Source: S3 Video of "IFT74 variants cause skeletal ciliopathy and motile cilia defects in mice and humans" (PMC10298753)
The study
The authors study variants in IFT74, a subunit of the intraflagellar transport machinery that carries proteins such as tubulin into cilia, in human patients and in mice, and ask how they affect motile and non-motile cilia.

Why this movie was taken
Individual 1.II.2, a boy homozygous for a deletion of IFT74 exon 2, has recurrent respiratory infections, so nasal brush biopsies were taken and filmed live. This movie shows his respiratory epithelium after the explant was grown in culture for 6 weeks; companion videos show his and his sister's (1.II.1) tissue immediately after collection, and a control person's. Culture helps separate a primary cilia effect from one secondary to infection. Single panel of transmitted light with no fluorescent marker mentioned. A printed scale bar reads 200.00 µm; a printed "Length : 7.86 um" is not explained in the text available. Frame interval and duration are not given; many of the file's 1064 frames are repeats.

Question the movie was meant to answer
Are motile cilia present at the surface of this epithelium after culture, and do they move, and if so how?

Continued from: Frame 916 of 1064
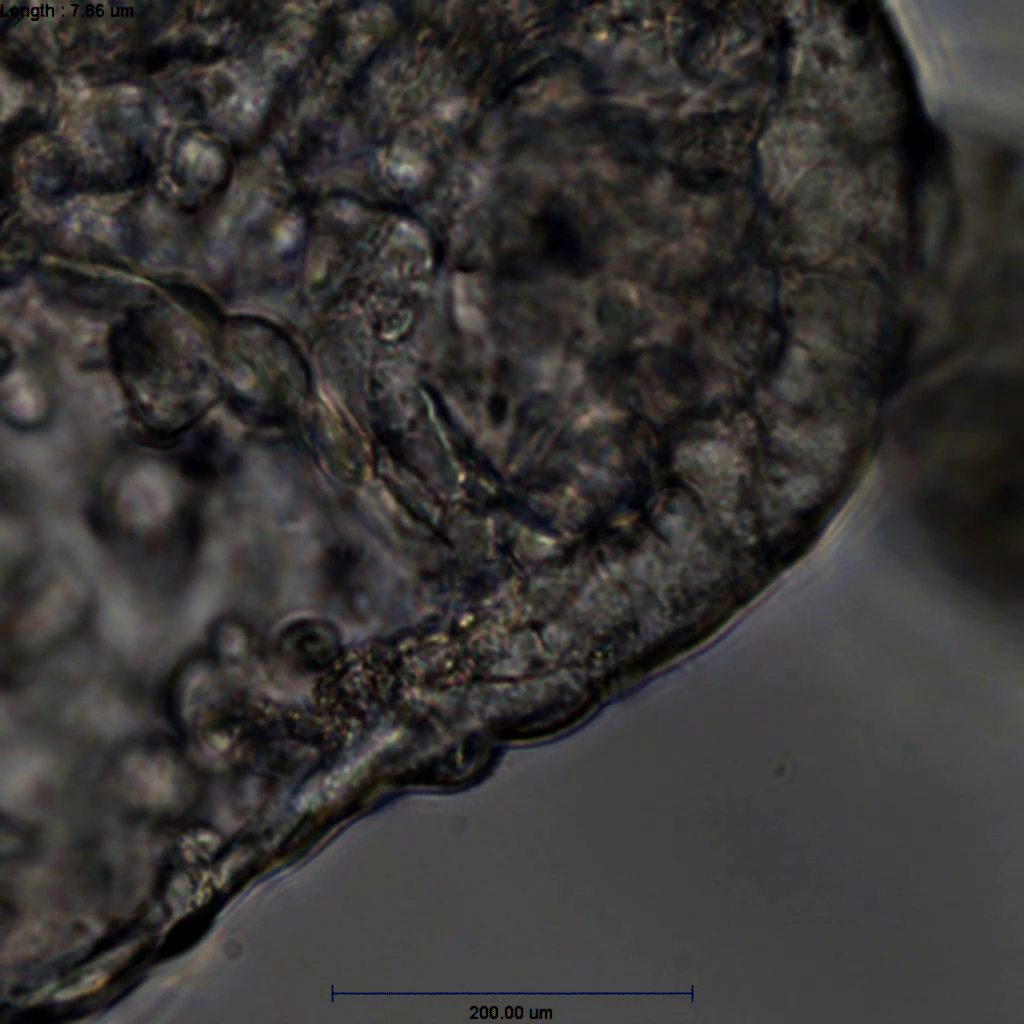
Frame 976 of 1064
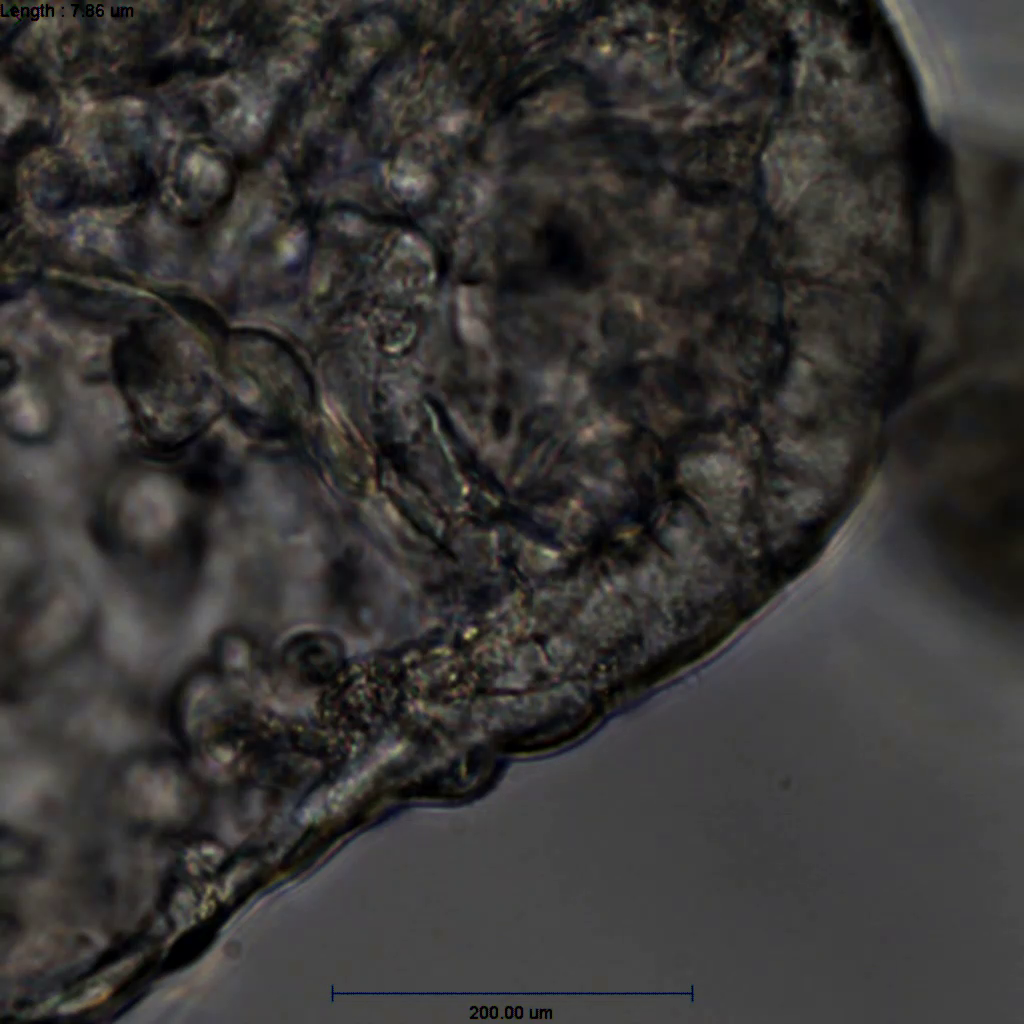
The tuft keeps moving, with a swing near frame 935 of nearly 2 µm on the printed scale. Its reach has not grown, and no neighbouring stretch of margin has begun to move, so the same few projections account for all the ciliary activity I can see. Surface cells, bulging cells and the granular cluster drift together by about 7 µm, steadily one way, and the bare edge and adjoining streaks follow unchanged.

The fluid particle moves about as far as the tissue and in almost the same direction, so the sideways slip noted at frame 916 has not lasted. That again favours a weak, changing current over sustained ciliary propulsion.

The bulging bodies on the margin keep their outlines and neither swell nor retract. In other cells, actively forming blebs typically change shape within tens of seconds to minutes, so these are probably stable cell bulges or old blebs. With the movie's duration unknown, this says little about cell health.

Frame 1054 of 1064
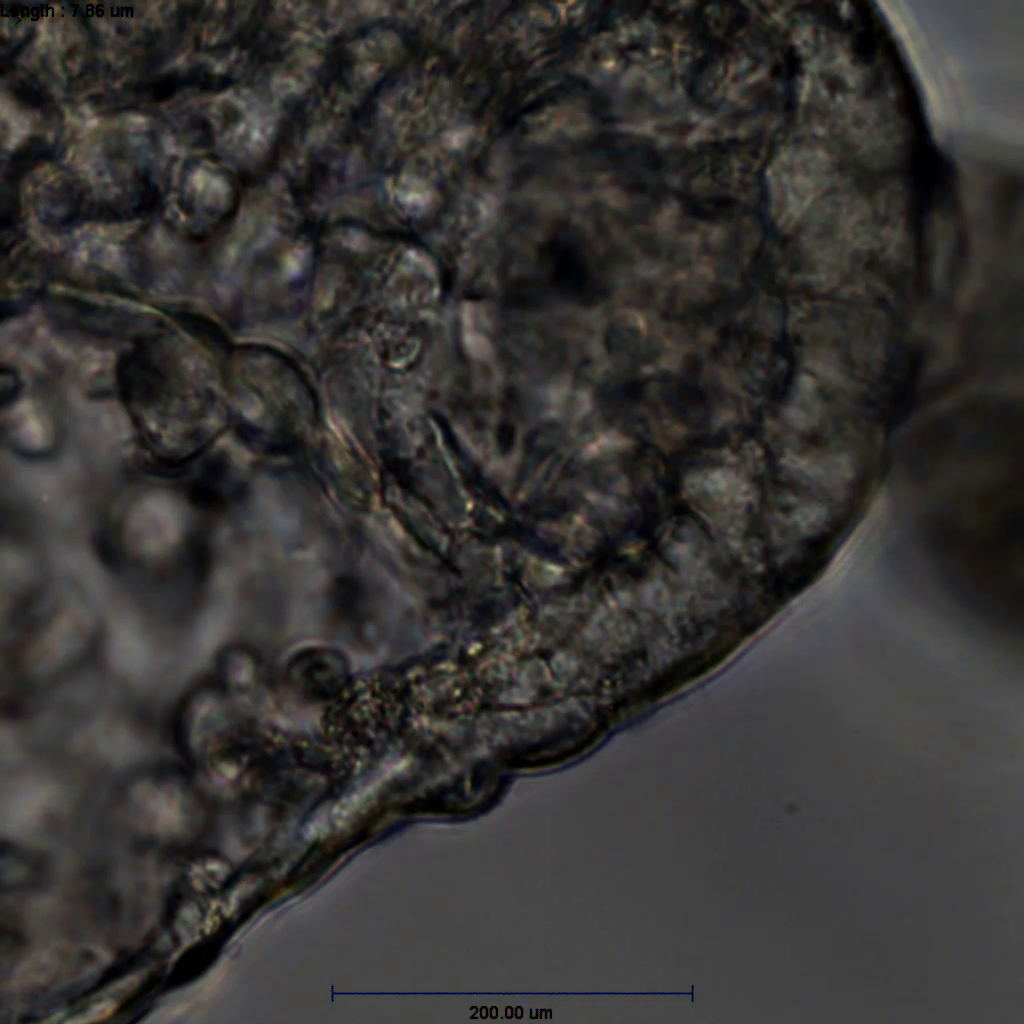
The tuft makes two of its largest swings, near frames 999 and 1053, displacing the gap between its projections by nearly 3 µm on the printed scale. Its motion has now recurred many times, most often about every 60 frames. The projections nearest the bulging cells cycle faster, roughly every 40 frames, so neighbouring cilia within this small patch seem not to be coordinated. Elsewhere the edge stays bare and still while surface cells, bulging cells and the granular cluster drift together by about 9 µm over a longer interval.

The fluid particle moves about 15 µm, slipping some 6 µm relative to the tissue, mainly away from the surface. This slip has kept changing direction and size, as expected from a weak current rather than ciliary propulsion.

Sparse, short, feebly moving cilia after six weeks away from the infected nose fit an intrinsic assembly problem, for which impaired tubulin delivery is a plausible cause. Cultured control tissue, axonemal tubulin staining and electron microscopy would test this.

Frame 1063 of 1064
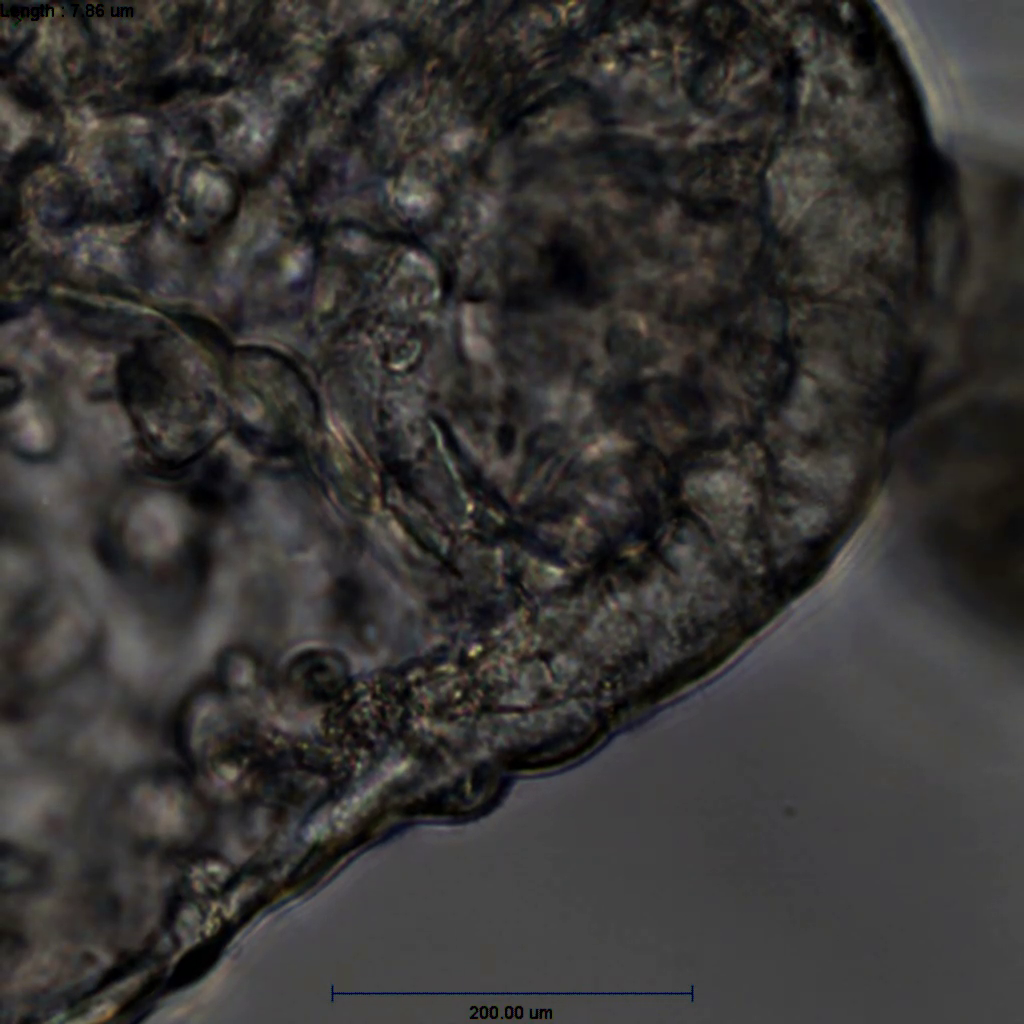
The tuft recovers from its last swing within these few closely spaced frames: the gap between its projections, nearly closed at frame 1053, reopens by frame 1063, a shift of about 2 µm on the printed scale. Meanwhile surface cells, bulging cells and the granular cluster move by only about 1 µm in the same slow drift, so this is local bending and not carried by the tissue. The rest of the apical border shows no flicker. The fluid particle moves about 2 µm, too little to suggest ciliary flow.

By the printed bar, a 6-7 µm cilium would span about a dozen pixels in length, but at roughly 0.25 µm wide it would be thinner than one. What I see as single projections may therefore be small bundles of cilia, and isolated or still shorter ones elsewhere could be missed. A dense, full-length coat should be visible on this edge, and it is absent.

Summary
In healthy airway, multiciliated cells assemble cilia by intraflagellar transport, and dynein motors bend them in coordinated waves that move mucus. IFT74, with IFT81, helps deliver tubulin to the growing tip. After six weeks in culture, this boy's epithelium remains a coherent sheet with a thick rounded end, a flattened margin, bulging cells and a granular cluster. Most of its visible edge is smooth and bare. One patch, about 23 µm long on the printed scale and lying between the bulging cells and the rounded end, carries a handful of short, fine projections, probably stunted cilia.

Those projections move from beginning to end. The gap between two of them narrows, shifts by about 1-3 µm and reopens again and again, most often about every 60 frames of the file. The part nearest the bulging cells cycles roughly every 40, so the tuft is not well coordinated. The edge on either side shows no such rhythm. Meanwhile the tissue drifts steadily as one body, about 115 µm in all on the printed scale, without contracting or rearranging. The smaller fluid particle, followed throughout, travels about 30 µm farther than the tissue, obliquely away from it. Its slip along the margin even reverses (frames 688 and 916), which suggests a weak current rather than ciliary flow. Frame timing is unknown, so no beat frequency can be given.

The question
Motile cilia are probably present, but very few, short and confined to one patch, and they move with a small, irregular, poorly coordinated swing (frames 41, 101, 453, 551, 999 and 1053). The repeated rhythm, its restriction to the tuft and its independence from the drift make active bending more likely than passive wobble. In the control person's fresh sample a long fringe flickers over a large part of the surface, although that film differs in culture time and optics. The projections measure about 4-6 µm by the printed bar, and less if the bar overstates size, as 50 µm rounded cells in the sister's film suggest. The printed "7.86 um" also appears in both siblings' fresh-tissue films, so it is not a cilium measured here. Isolated or shorter cilia, and surfaces out of focus, remain untested. In another family with IFT74 exon 2 deletion, airway cilia were also sparse and short (PMC10586200), so the tuft fits an assembly defect. This movie alone cannot show the cause, because bare stretches could be cells that never became multiciliated.

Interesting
1. The few short cilia still move, so their motors seem at least partly active and length and number may limit clearance more than dynein does. I am fairly sure of the movement and less sure of its cause. High-speed video at known frame rate, with acetylated tubulin and DNAH5 staining of the same patch, would test this.

2. The epithelium differs along its edge: the rounded end is a thick band, perhaps 70 µm by the printed bar, while the other margin is flat. Cells may be tall or stratified in one place and dedifferentiated in the other, and the tuft lies toward the thick side. I am moderately sure of the difference, but oblique viewing could exaggerate it. Sections stained for FOXJ1, KRT5 and acetylated tubulin would test whether the bare cells had entered the multiciliated programme.

3. Rounded bodies about 50 µm across persist inside the fold, and the refractile granular cluster keeps its arrangement while drifting. The bodies could be cysts with hidden inward-facing cilia or swollen cells; the grains could be secretory granules, lysosomes or packed debris. My confidence is low. Confocal imaging of ZO-1 and acetylated tubulin, with MUC5AC and viability staining, would separate these.

